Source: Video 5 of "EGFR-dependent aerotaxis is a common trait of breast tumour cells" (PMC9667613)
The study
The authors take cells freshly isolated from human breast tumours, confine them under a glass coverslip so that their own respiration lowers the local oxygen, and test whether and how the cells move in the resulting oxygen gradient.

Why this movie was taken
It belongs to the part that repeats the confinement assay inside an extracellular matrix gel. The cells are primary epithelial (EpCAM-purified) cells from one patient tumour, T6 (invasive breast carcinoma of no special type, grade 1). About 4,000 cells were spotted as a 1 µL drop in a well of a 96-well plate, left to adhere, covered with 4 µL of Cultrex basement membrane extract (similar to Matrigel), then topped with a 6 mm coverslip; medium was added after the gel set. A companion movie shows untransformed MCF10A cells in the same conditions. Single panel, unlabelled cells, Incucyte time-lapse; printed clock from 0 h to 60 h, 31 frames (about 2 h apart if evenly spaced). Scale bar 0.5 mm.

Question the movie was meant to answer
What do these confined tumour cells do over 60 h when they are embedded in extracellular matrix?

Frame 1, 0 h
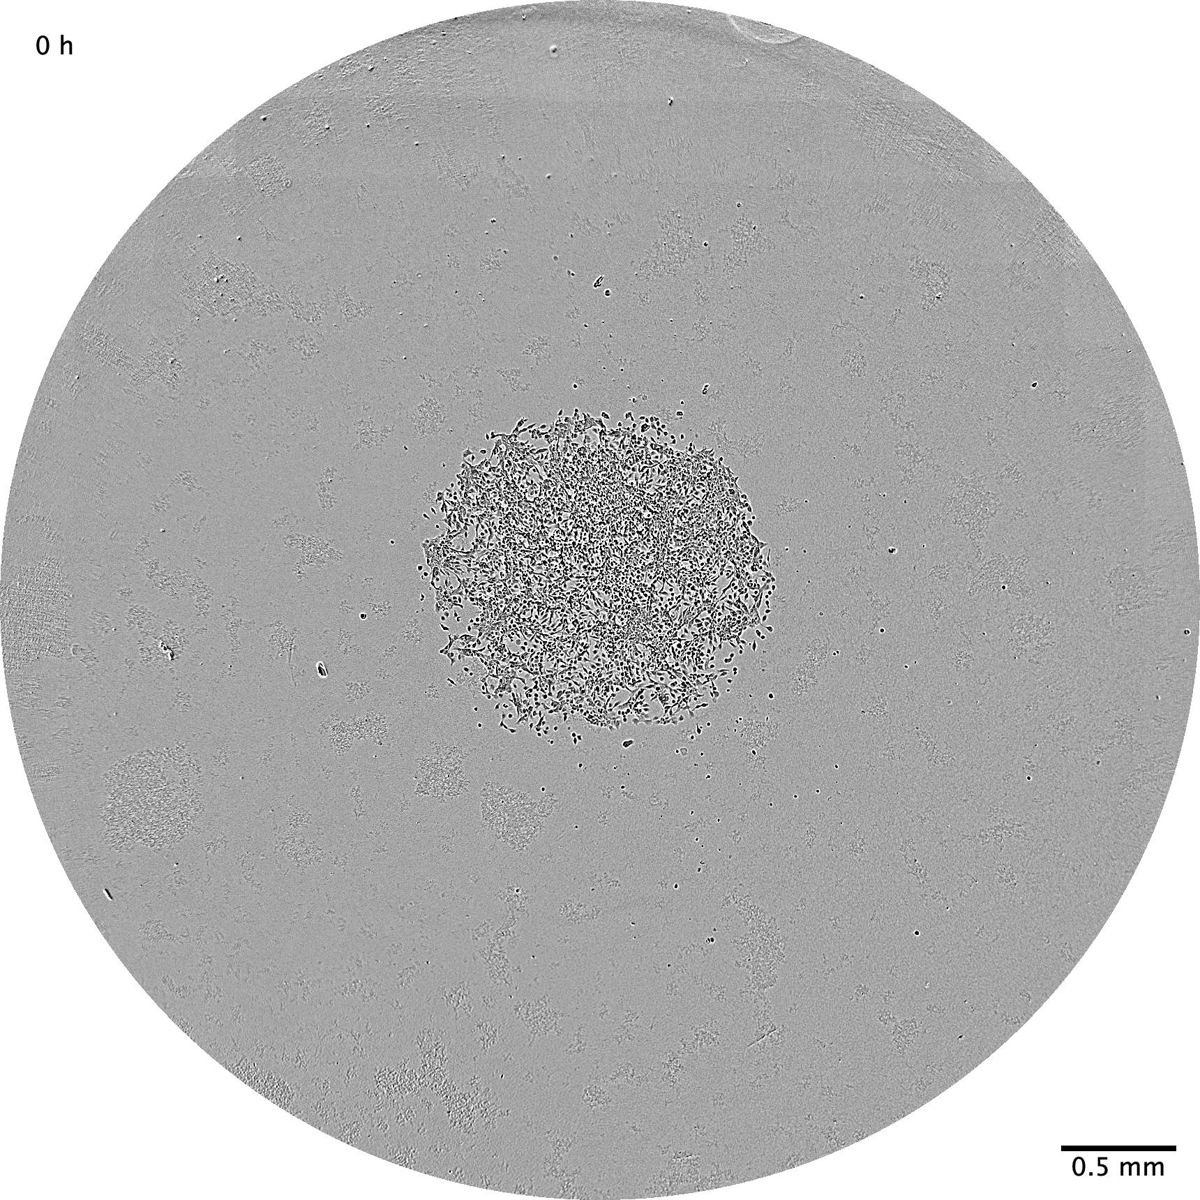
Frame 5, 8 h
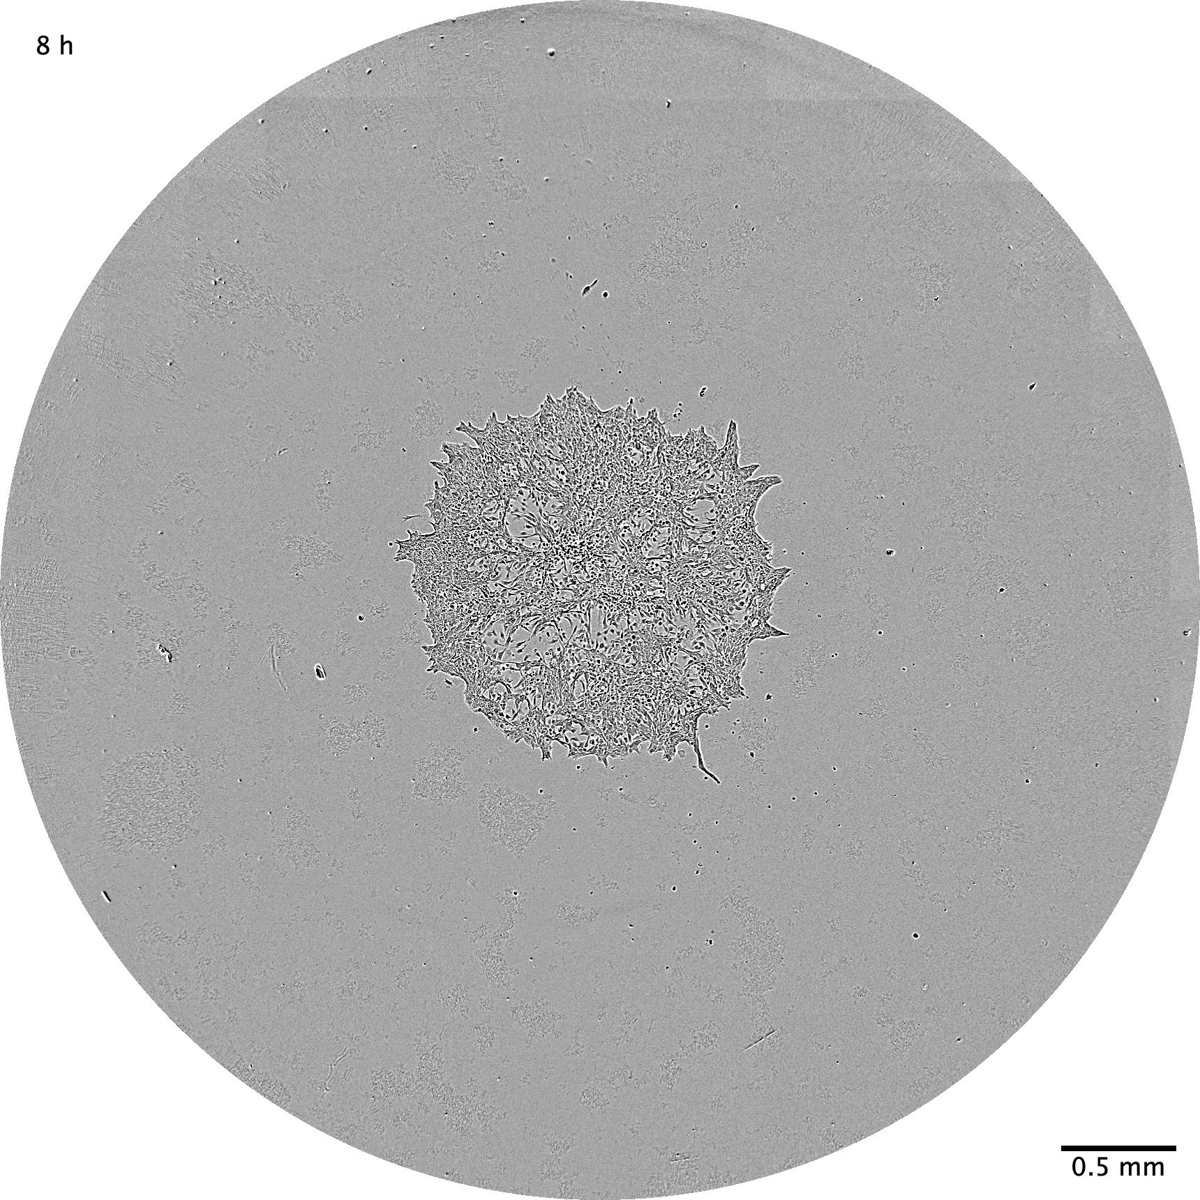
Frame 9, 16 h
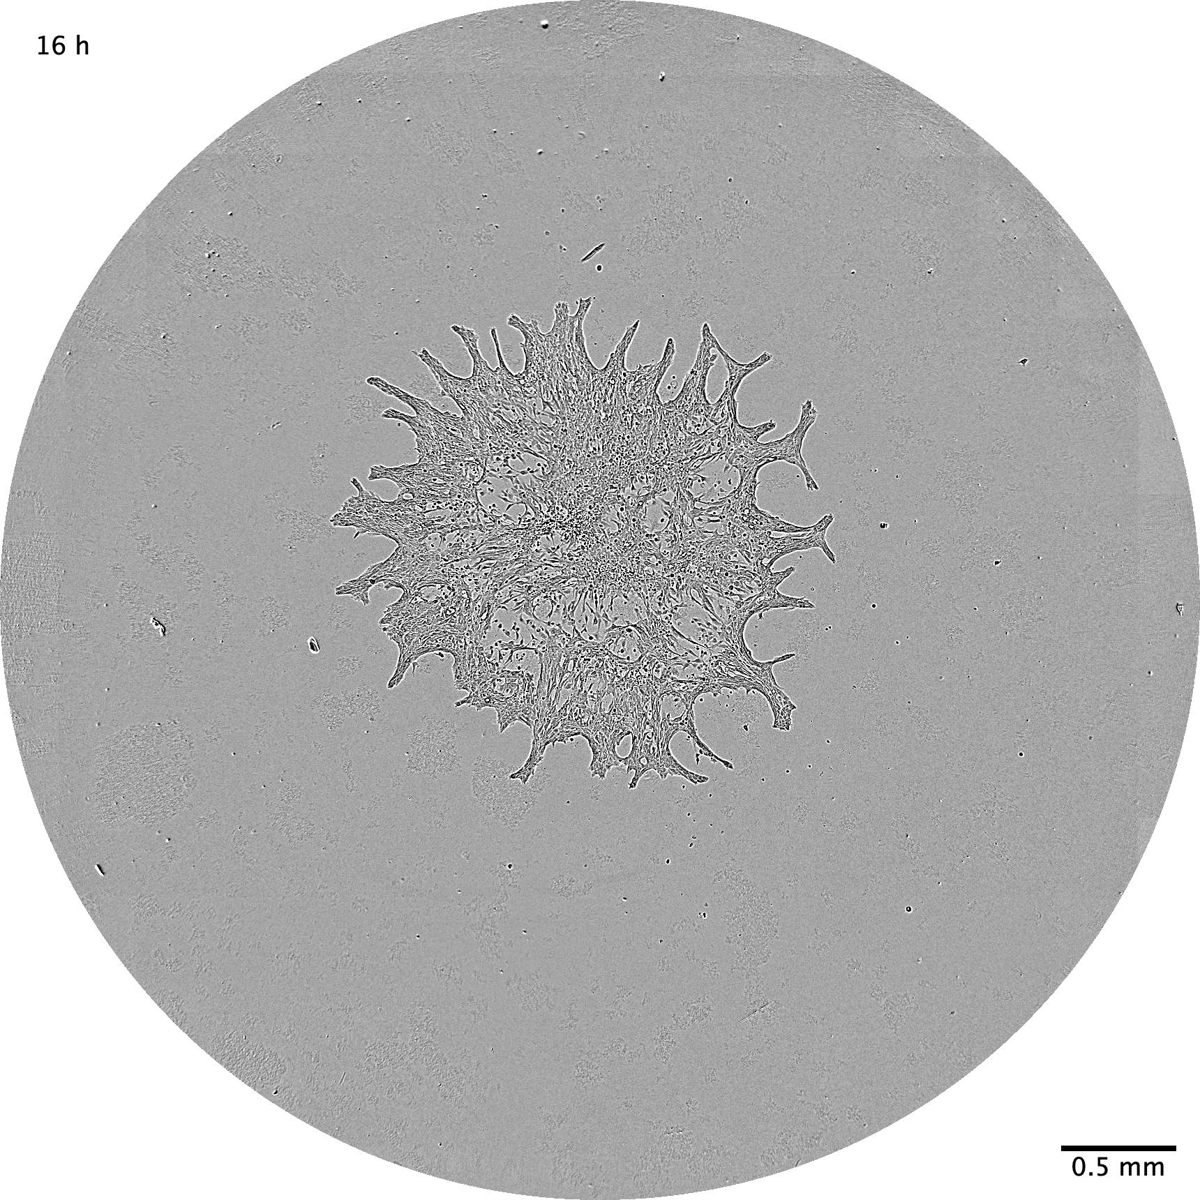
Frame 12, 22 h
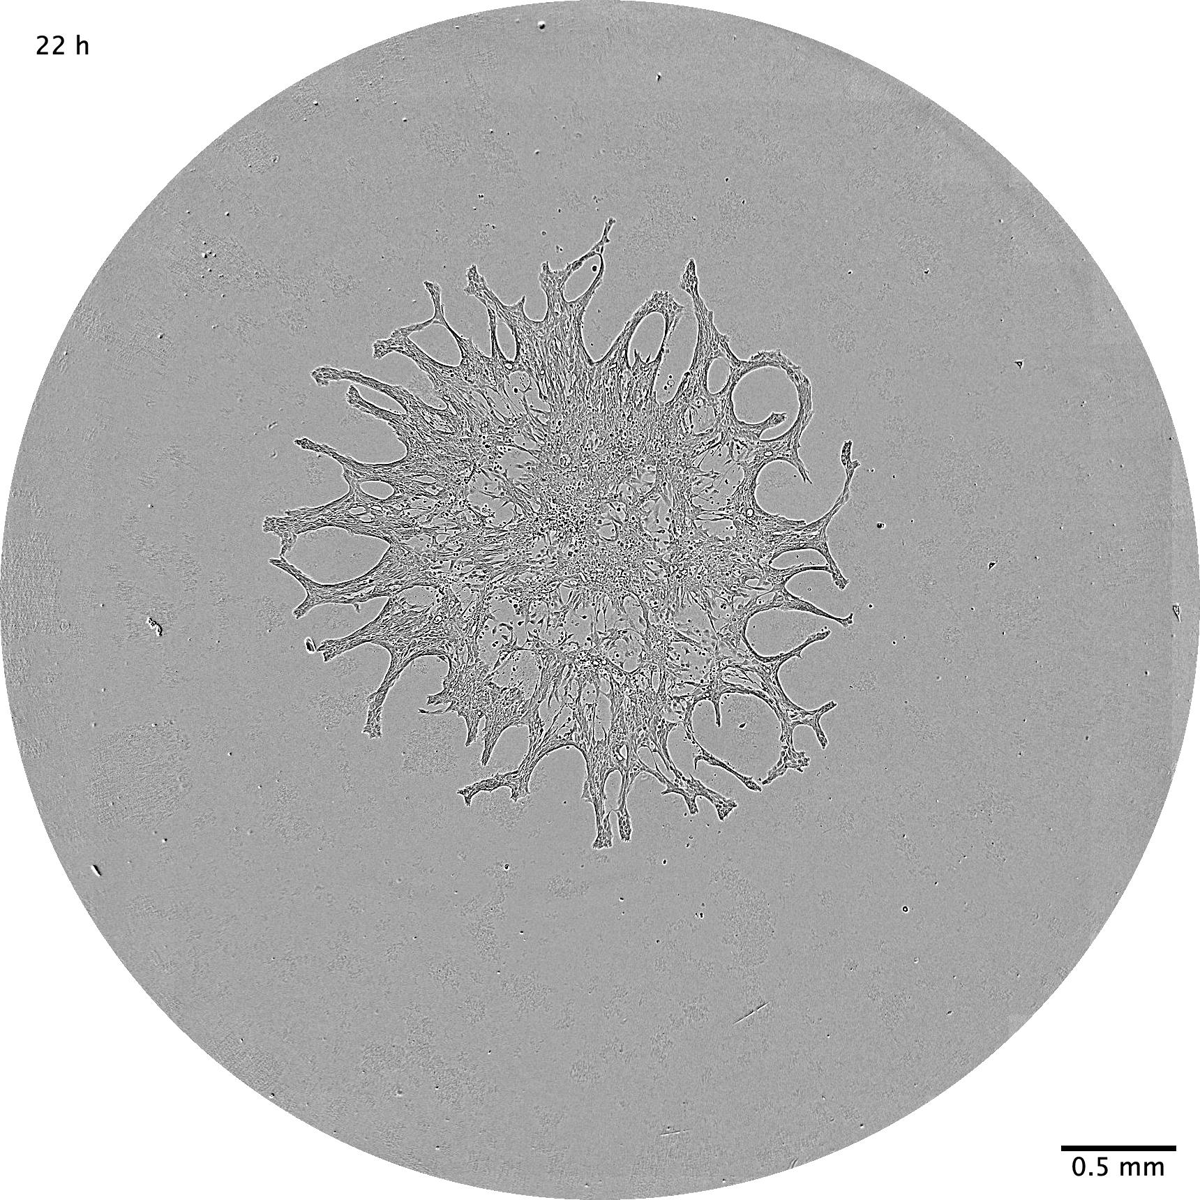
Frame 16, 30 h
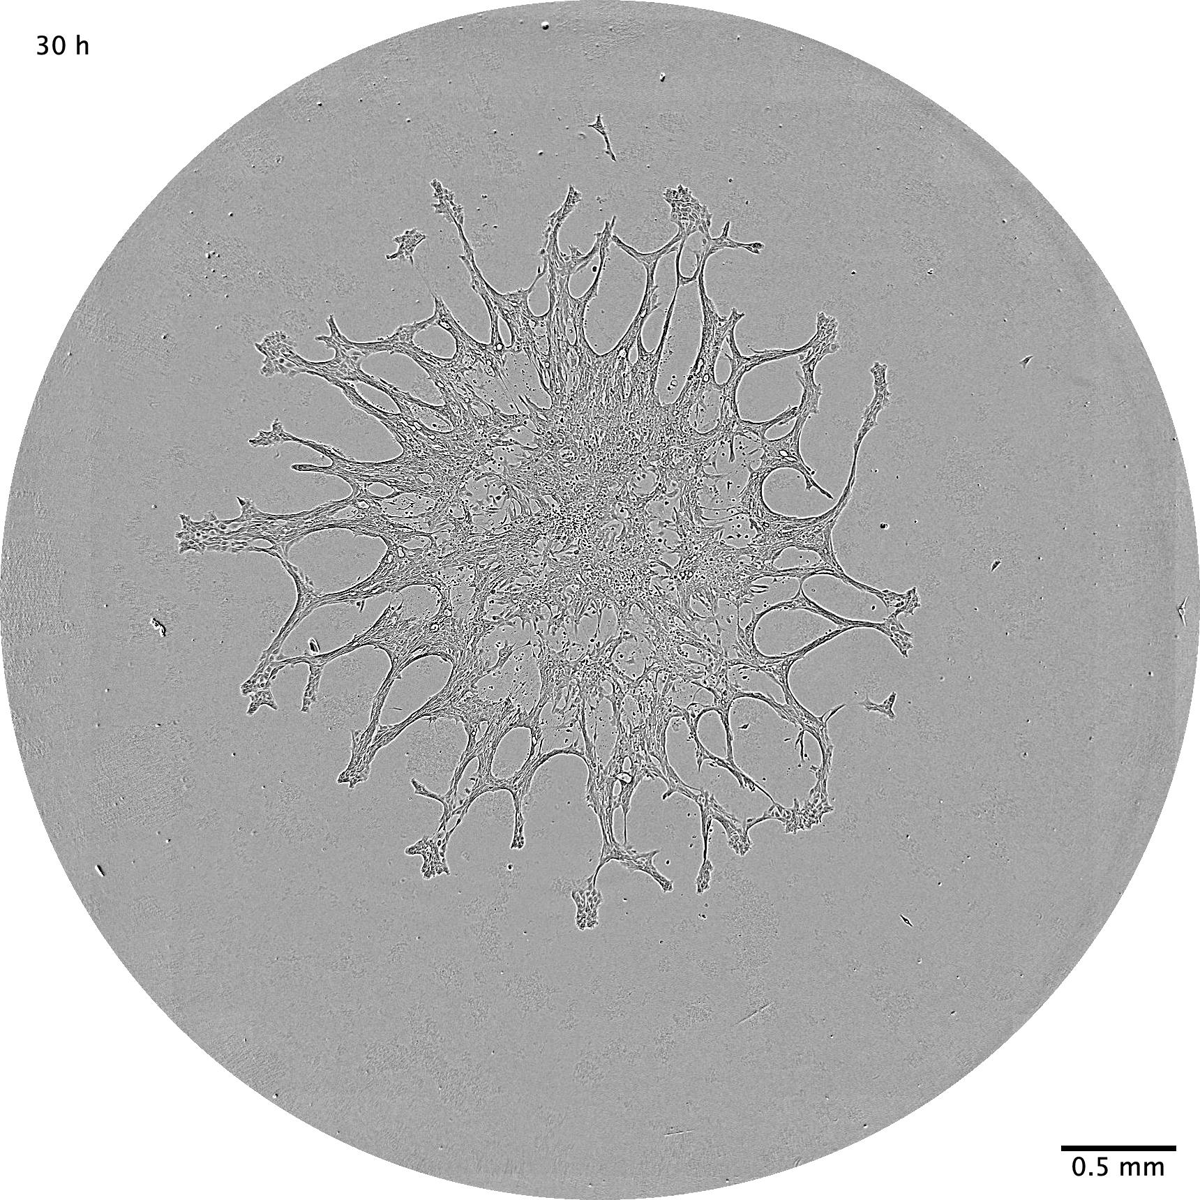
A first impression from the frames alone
A possible satellite cell stays put for about 20 h, then may leave with, or as, the first 'freed' top group after an arm reaches it. The frames show a small elongated object outside the colony from the start. It changes outline and angle between frames, which suggests a living cell or pair rather than debris, but apart from the whole-field shift it hardly moves up to about 18 h. The top arm reaches it at about 20-22 h. By 24 h a few-cell group lies beyond the arm tip, travels outward until about 34 h, and then stalls. The notes treat this group as detached arm cells. It may instead be, or include, the satellite, which would make it an internal control: a lone tumour cell away from the crowd does not travel until the colony arrives. Contact, a secreted or matrix cue, or the oxygen gradient reaching it could each switch it on. It would also weaken the use of this group as evidence for escape of arm cells.

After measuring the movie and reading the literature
Lone tumour cells in gel wait, then absorbed
Two lone living tumour cells sitting ahead of one invading colony in gel kept changing shape but went almost nowhere for 20 and 42 hours, until the colony reached them and they appeared to join it; the group of cells that soon broke free near the first one most likely came from an arm tip, not from the waiting cell.

What could not be tested comes first. The cells are unlabelled, frames are 2 h apart, oxygen was not measured in the gel, and no movie shows lone T6 cells under a coverslip without gel. Identity after contact and the cause of staying put are therefore inference.

About half a millimetre above the colony lies a small elongated object. It is a living cell, or a pair. Against an inert dot beside it, it doubles its area and shortens and lengthens reversibly, while the dot is constant. It hardly travels: 28 µm net in 20 h, never over 52 µm from its start. The first reader was right on this.

The proposed departure does not hold. At 20 h an arm tip has already passed the cell, which is still separate, 28 µm from the nearest colony edge. At 22 h a strand joins two arms across the cell's position and along its axis, with a dark spindle in it, and stays to 36-38 h. Meanwhile the arm tip advances 122 and 129 µm per 2 h and the freed group continues with 114 and 103 µm; the satellite would have needed 347 µm in 4 h. The group is most simply shed arm-tip cells. The equal areas of satellite and group speak the other way, so a one-cell contribution is not excluded.

A second lone cell, 1.33 mm from the rim, puts out protrusions but stays within 19 µm for 42 h. A travelling group merges with it by 48 h; a side spike remains in about the same place to 56 h, shifted about 45 µm, and never runs ahead. In the MCF10A gel movie 1 of 1 lone cell behaves alike, at most 56 µm before the colony joins it. A lone MCF10A cell without gel covers about 1 mm of path in 20 h against 303 µm in about 24 h in gel: one cell each, the former with a weak fiducial.

So 3 of 3 recognised living lone cells, in two wells, stayed until the colony came. Gel restraint, isolation, a weak gradient or a less motile cell type could each explain it. Against a strong reading, the paper's gel-free single T6 cells also have only about 70 µm net displacement per day, and my census could not show that no other living satellites exist.

The source paper describes cohorts in matrix and random single cells outside it, but neither text nor Fig 6 treats satellites. It remains the nearest opened work. The finding is a useful internal control of modest interest.

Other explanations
(a) The satellite becomes or joins the freed group: needs 347 µm in 4 h, or 233 µm in 2 h to reach the tip, while a spindle remains at its site. For it: equal area of satellite (20 h) and group (24 h). 0.1, including a contribution of one cell.
(b) Debris or focus change: neighbouring debris is constant; this object doubles in area with reversible changes. Below 0.02.
(c) Contact or an arm-borne cue switches on travel: satellite 2 remains as a side spike for about 10 h after contact and shifts only about 45 µm, n = 1. 0.1.
(d) The oxygen gradient reaching the cell switches it on: no outward drift while the colony edge closed from 506 to 28 µm. Oxygen was not measured in gel. 0.05 as a launch trigger; 0.3 that too weak a gradient contributes to staying.
(e) A less motile or different cell type (for example residual fibroblasts): unlabelled, spindle-shaped. 0.2.
(f) Ordinary random motility with small net displacement, no gel effect: fits net displacement; less well the short path (190 µm in 20 h, though 2 h sampling). 0.25.
(g) The 20 h shortening is a contact response or division: similar shortening at 8-10 h far from any arm. Cannot tell.

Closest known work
Nearest opened: PMC9667613 (source; passages, Figs 2 and 6, Sup Fig 2). Same: T6 cells, isolated cells move at random with small net displacement, invasion in gel goes as cohorts. Left as new: lone cells inside the gel assay staying put and being reached and apparently absorbed (2 T6, 1 MCF10A).
PMC6208388 (opened, keyword passages): respiration-deficient rho0 MCF10A cells do not migrate directionally under confinement although isolated-cell motility is intact. Same idea that direction needs a self-made gradient; differs: no gel or satellites in the passages read.
PMC8378850 (opened, keyword passages): Dictyostelium ring; aerotactic bias mostly in the ring region, oxygen high in front. Differs: amoebae, no matrix.
PMC12410839 (abstract only): groups rupturing from invading strands, like the shed tip; microchannels, no pick-up of cells.
PMC2927909 (abstract only): contact inhibition of locomotion, an untested lead.
Seven searches gave no paper on stationary lone cells ahead of an aerotactic front being taken up; they match title and abstract words only, so absence is weak evidence.

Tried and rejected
Satellite as source of the freed group: rejected on speed and continuity. Debris: rejected. Drift: removed with local fiducials. Whole-frame phase correlation differed from local fiducials by several pixels after 22 h or locked to zero shift, so it was dropped for the main movie. A candidate lone cell near (1090,758) was a static scratch. Automatic scoring in movies 1-3 was too drift-sensitive. A census of isolated objects ranked satellite 1 first in the main movie and the known MCF10A cell first in movie 4, with most of the other objects listed in movie 4 stable; in the main movie its 102 objects include background texture and broken tracks and satellite 2 was not in its top 12, so it cannot prove that only two living satellites exist. Hence '2 of 2' means those recognised by eye among 12 inspected. The gel-free MCF10A track uses a weak fiducial (match 0.46-0.47 at 2-4 h), a scale read from the displayed bar (about 4.85 µm/px), and assumes one identity across 2 h gaps. Movie 4 tracking is reported only for frames 1-13; from frame 14 outlines include neighbouring processes, and its fiducial match is 0.69-0.88.

